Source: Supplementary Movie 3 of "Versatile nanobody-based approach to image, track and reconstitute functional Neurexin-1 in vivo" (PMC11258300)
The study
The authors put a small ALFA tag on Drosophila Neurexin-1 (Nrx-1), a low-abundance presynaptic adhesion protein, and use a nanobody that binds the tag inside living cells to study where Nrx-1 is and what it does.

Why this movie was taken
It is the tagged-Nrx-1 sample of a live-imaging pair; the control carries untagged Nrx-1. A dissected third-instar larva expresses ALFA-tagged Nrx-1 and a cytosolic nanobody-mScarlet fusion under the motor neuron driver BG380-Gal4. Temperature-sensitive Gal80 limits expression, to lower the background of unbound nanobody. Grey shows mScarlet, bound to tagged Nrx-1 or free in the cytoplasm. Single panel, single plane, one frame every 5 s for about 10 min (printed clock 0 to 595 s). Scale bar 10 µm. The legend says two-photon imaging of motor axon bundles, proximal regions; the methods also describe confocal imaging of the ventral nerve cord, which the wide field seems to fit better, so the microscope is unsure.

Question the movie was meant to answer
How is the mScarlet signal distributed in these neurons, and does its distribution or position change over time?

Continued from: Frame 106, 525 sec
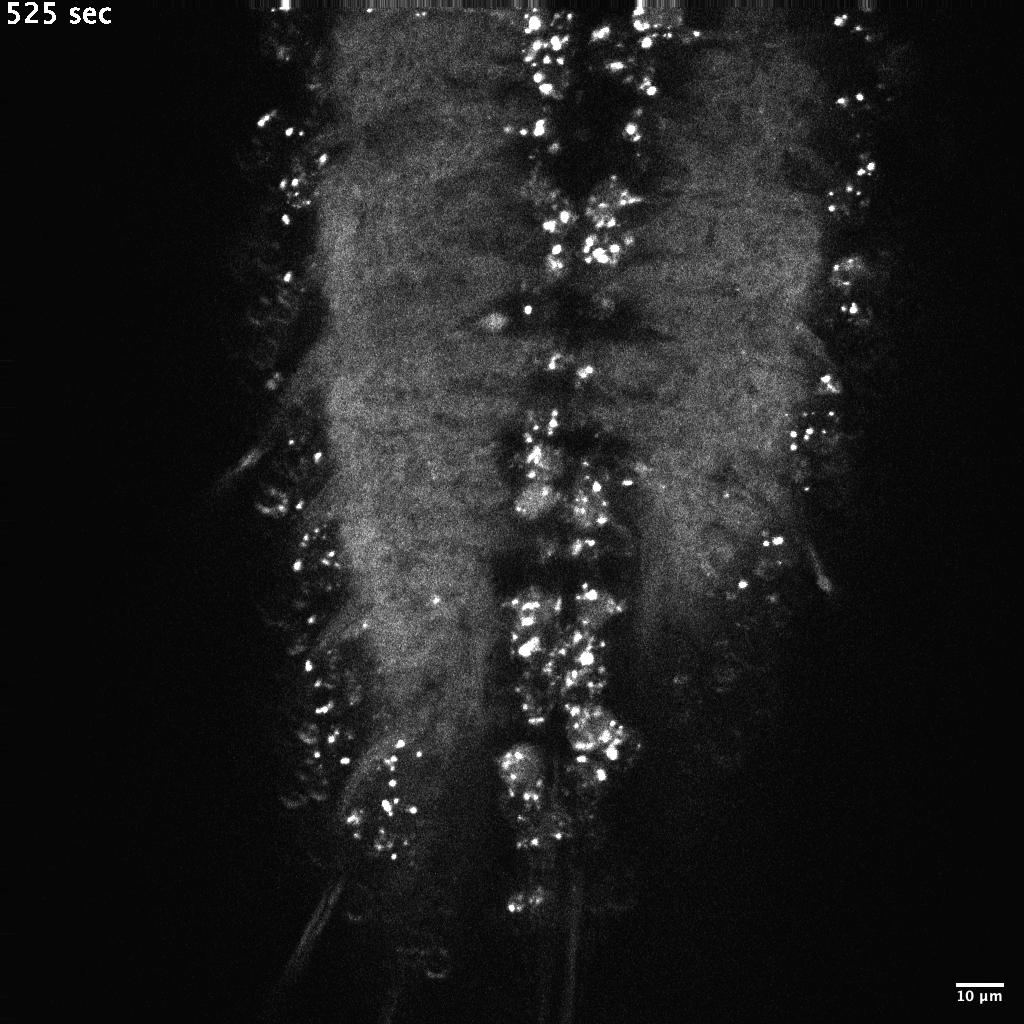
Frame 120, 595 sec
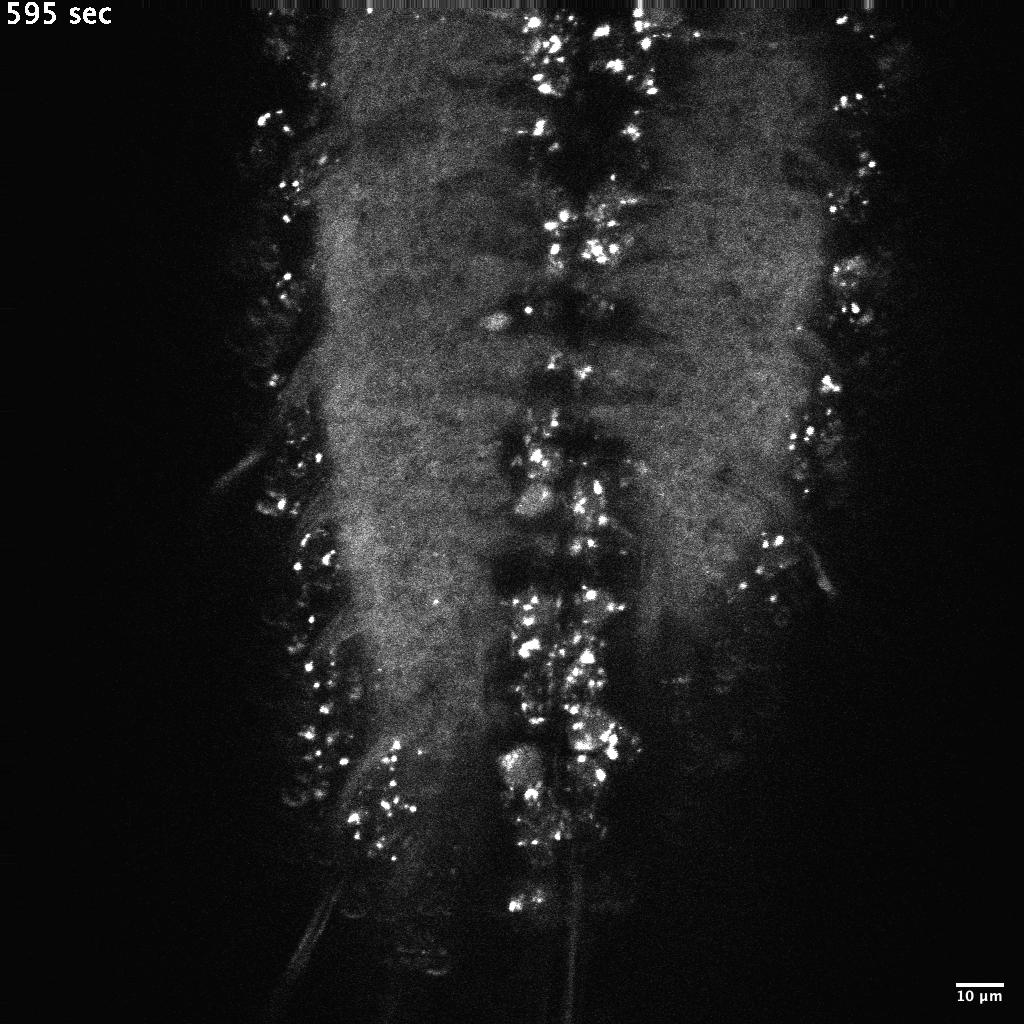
Motor neurons end the recording with large Nrx-1/nanobody puncta still concentrated in the midline somata. Only about a fifth of the brightest starting puncta can be followed the whole way, because the plane has drifted past many; those that can have shifted by no more than about 3 µm. Resident organelles or immobile complexes of tagged Nrx-1 and probe remain the best explanation for them.

The clearest movement in this interval is in the anterior neuropil, where one of two touching puncta leaves its neighbour at about 530 s, moves about 4 µm toward the midline by 555 s (near 0.15 µm/s) and then rests, while the neighbour stays put. Whole-tissue drift or focus change would not separate them in this way, so this is a short carrier run, or cargo splitting off a larger organelle.

At the posterior lateral edge of the cord a faint punctum shifts about 3 µm outward between 530 and 560 s, slips back about 1 µm and stays until near the end, dimming at times; it may be a carrier in short steps or an oblique neurite crossing the plane. Other neurite puncta mostly dim in place, and no outward run is visible along the nerves.

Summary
Motor neurons make Nrx-1 in the soma, sort it through the ER and Golgi, and normally ship it on vesicles along axons to presynaptic terminals at body-wall muscles. The cytosolic nanobody binds only tags facing the cytoplasm, and unbound probe also fluoresces.

From 0 to 595 s, mScarlet stays concentrated in large, mostly stationary puncta inside midline somata, probably Golgi, endolysosomes or immobile complexes. Neuropil and exiting nerves carry a dimmer, mostly smooth signal, with sparse puncta along fibres. Most of these rest, but several clearly travel: inward along a lateral nerve root (9 µm, 90-130 s), toward the cord in a posterior nerve (15 µm, 140-220 s), across the neuropil (12 µm, 190-220 s), and back and forth on one transverse fibre (290-510 s). Speeds average 0.2-0.4 µm/s, with pauses and reversals.

Lateral somata come into view, most strongly from 300 s, and the neuropil looks fuller while some midline cells and nerves fade. These changes probably reflect a drifting focal plane rather than Nrx-1 redistribution.

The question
Yes, for both parts. mScarlet is strongly punctate in somata, sparsely punctate along neurites, and mostly smooth in neuropil and nerves. In the paired control with untagged Nrx-1, somata, neuropil and nerves are nearly smooth, with few puncta, so the puncta depend on the tag; the smooth part may largely be free probe. The overall distribution holds steady, but individual puncta change position. About 85-90% of bright somatic puncta lie within 1 µm of their place 75 s later; over longer spans many are lost to focal drift. A minority of small puncta move directionally while their neighbours stay still. The two followed in nerves both moved toward the cord. None was followed out of a soma or outward along a nerve, so export to terminals is not shown, nor is its absence, given one drifting plane every 5 s.

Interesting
One carrier ran about 9 µm inward on a transverse fibre, paused for over a minute, ran back to its start and turned again (290-510 s). Opposing motors on one cargo would do this, and Rab7 endosomes move both ways in BG380-driven motor axons (PMC5802963). The reversal is clear, the motors a guess. Imaging tagged Nrx-1 with Rab7 while reducing dynein or kinesin-3 would test it.

One midline soma stays almost evenly filled beside punctate neighbours, clearest from 150 to 595 s. It resembles the control somata, so it may hold excess free probe or little tagged Nrx-1. The difference is clear, the cause uncertain. An independent Nrx-1 stain plus probe levels per cell would test it.

Somata keep the large puncta while nerves stay mostly smooth. Motor neurons contribute mainly dendrites to the neuropil, and their presynaptic terminals lie on muscle, so low central enrichment is plausible. Alternatively, probe binding or overexpression holds Nrx-1 back: in other work, too much Nrx-1, like too little, disturbs axonal microtubules and transport (PMC6255869). I am confident of the contrast, not the cause. Endogenously tagged Nrx-1 at neuromuscular junctions, with and without nanobody, would separate these, and bleaching a stretch of nerve would reveal outward supply.

